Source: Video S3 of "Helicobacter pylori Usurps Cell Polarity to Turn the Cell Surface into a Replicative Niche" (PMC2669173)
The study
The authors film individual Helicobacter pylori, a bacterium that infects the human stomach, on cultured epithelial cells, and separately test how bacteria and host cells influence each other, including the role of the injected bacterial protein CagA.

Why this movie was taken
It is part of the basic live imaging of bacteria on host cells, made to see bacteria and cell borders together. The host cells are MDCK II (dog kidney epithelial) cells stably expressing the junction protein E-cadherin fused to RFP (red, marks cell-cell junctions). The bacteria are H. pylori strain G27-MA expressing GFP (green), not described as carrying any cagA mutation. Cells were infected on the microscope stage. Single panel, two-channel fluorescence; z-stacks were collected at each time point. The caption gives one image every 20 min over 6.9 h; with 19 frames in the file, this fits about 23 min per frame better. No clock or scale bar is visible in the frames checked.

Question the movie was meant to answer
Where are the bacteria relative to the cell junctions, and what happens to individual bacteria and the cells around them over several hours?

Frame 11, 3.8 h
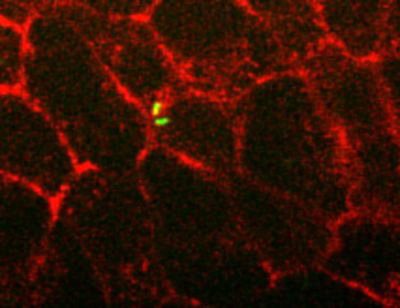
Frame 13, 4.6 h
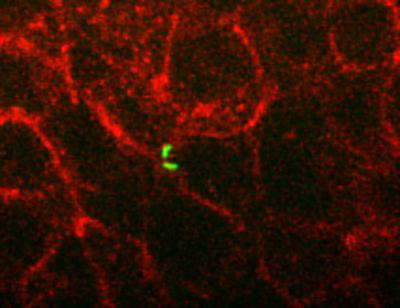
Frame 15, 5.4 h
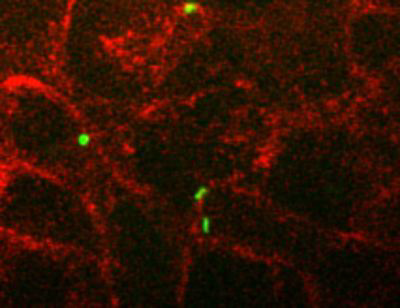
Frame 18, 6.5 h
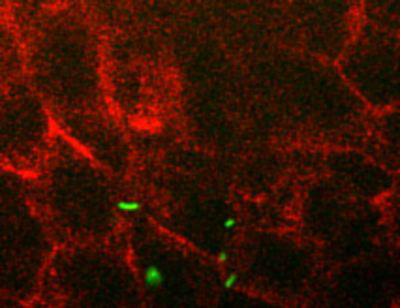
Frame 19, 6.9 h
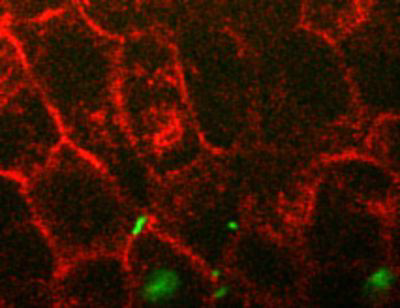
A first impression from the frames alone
Progeny get shorter at each division: bacterial number rises faster than biomass. Seen: the founder is a long curved rod at 3.1 h, its two daughters are each about half that length, and the upper one is replaced by two very short rods at 5.8 h. By 6.9 h none of the three has regained the founder's length, and their summed length by eye is not much above the founder's. A rod in steady growth would be expected to roughly regain its parent's length before dividing. Inference: divisions at this site may be reductive, with septation outrunning elongation, for example because a nutrient runs short or the cells are adapting to surface life. The earlier notes stress multiplication; this reading says net growth may be small. Tilt out of the imaged plane could also shorten the rods.

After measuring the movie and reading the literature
One stomach bacterium split early, then stopped growing
In one family of Helicobacter filmed on host cells, one of two daughters divided again at about two thirds of the founder's length, giving two very short cells that did not lengthen during the last hour while the family's green signal faded.

A rod-shaped bacterium normally doubles its length and then halves it. The first reader thought that this family of Helicobacter was mainly halving. That holds for one division of two, and the decisive test, three-dimensional length from the z-stacks, cannot be run here.

The founder is 20 px long just before it divides, about 2.5 um by the scale bar of Fig. 1D, and its daughters are 11.0 and 10.6 px. That is ordinary division. The fair comparison is from one division to the next. The upper daughter grew to 13.7 px and divided, at 68% of the founder's length, into cells of 7.8 and 6.5 px (about 1.0 and 0.8 um). Together they carry about the parent's green signal, and they then separate, so a division fits better than an arrival. The sister did not divide.

Number rose threefold and summed length about 1.35-fold, so there was growth, nearly all of it before frame 15. In the last 69 min the three cells did not lengthen, and their summed green signal fell by about 40%, while one newcomer stayed bright. The fading is uneven; bleaching alone is unlikely, but focus, damage and death cannot be told apart.

Tilt is the best technical rival. A newcomer that seems to stand on end is short, wide and very bright. The short cells are narrow, hold about half the parent's signal each, and stay short in four frames. Synthetic capsules support this reading under a summed-light model; the movie's projection type is not stated.

The other movies give no second undersized division. In S1 the one lineage measured went from 15.5 px newborns to 25.1 px before the next division; the sister is unclear. S2 rods look long by eye. In S4 the main colony grows steadily, but a second small cluster neither grows nor stays bright, so a stalled, fading cluster is not unique to this movie. Wild-type microcolonies in Fig. 3 are mostly full-length rods at days 1 and 3, which speaks against lasting shortening on cells.

The paper prints the short cells in Fig. 1D without comment. Its median cycle is 227 min; the interval here, about 138 min, is short but within the plotted spread. Division going on while growth slows is well known in E. coli. The best reading is one such event, in one lineage that then stalled, through stress or chance. The cause is untested, and nutrient shortage is not supported because the medium is described as sufficient. Many founders, full z-stacks and a light-dose control would be needed.

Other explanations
1. Normal halving misread as shrinkage. Explains the first step completely. Not the second: pre-division 13.7 vs 20.1 px and newborn about 7.2 vs 10.8 px, both about a third smaller.
2. Tilt or standing on end, about 12%. FOR: projection type unknown; no z-stack. AGAINST: a newcomer that seems upright at frame 15 is short (8.8 px), wide (FWHM 6.7) and very bright (fitted 384), and the object followed from it is 18.4 px at frame 18 (identity inferred). The short cells are narrow (FWHM 5.0-5.7), carry about half the parent's flux each, and stay short in four frames. Synthetic tilted rods are bright and short, but only under a summed-light model; a maximum projection or single slice would weaken this.
3. A swimmer landed. Requires the upper rod to halve in length and flux at the same time; about 5%.
4. Focus or bleaching. FOR: brightness falls in the later frames; FWHM of the lower rod varies from 5.0 to 6.2. AGAINST: fading is uneven (lower rod fitted peak 190, 118, 138, 90; upper short cell 200, 218, 197, 185), and it cannot make one body two. The cause of fading stays undecided.
5. Dying or early coccoid cells, about 20% (overlaps with the main reading). FOR: stall and fading, also seen in a small S4 cluster. AGAINST: no swollen round form; the paper shows coccoids for the cagA mutant at day 1 or later.
6. Chance short division, or resizing after transfer to the dish, 20-30%; one event cannot separate it from stress.

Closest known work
Nearest, opened: PMC12706056 (passages). E. coli leaving exponential growth makes one or more 'reductive divisions' (citing older work) and divides unequally. Same: division continues as growth slows, with unequal products. Differs: E. coli, batch culture, whole populations. What is left as new is only one example in H. pylori on host cells.
PMC2669173 (opened): same movie; replication reported, short length not discussed.
PMC13018629 (opened, passages): E. coli and Salmonella volume falls as growth slows while proliferation goes on; no lineages on host cells.
PMC3731275 (opened, passages): wild-type H. pylori 2.22 +/- 0.75 um in broth; the founder is typical, the two short cells lie more than one sd below (newborn against a mixed population, so a loose comparison).
PMC3110553 (opened, passages): gas stress gives long, U-shaped or coccoid H. pylori, not small dividing rods.
PMC3093365 (opened, passages): iron and surface microcolonies; no single-cell length in the passages read.
PMC3228812 (search result only): control of division site in Campylobacter.

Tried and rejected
Fixed-threshold area was dropped as the length measure because peaks saturate before frame 15 and cells dim later; replaced by clipped capsule fits checked on synthetic capsules (a check failed on a coding error). Total GFP was dropped as a biomass measure for the same reasons. The first halving was dropped as evidence of shrinkage. S2's second half repeats its first (offset 134 frames), so it counts once. S4 cannot give single-cell lengths. The statement in my first draft that seven S1 bacteria stay rods was by eye and is withdrawn; one S1 lineage was measured instead. The claim that the stall is absent elsewhere is withdrawn because of the small S4 cluster. Ten searches and passages of six papers beside the source or including it found no report of reductive division in H. pylori on cells; older work outside the open collection was not reachable.

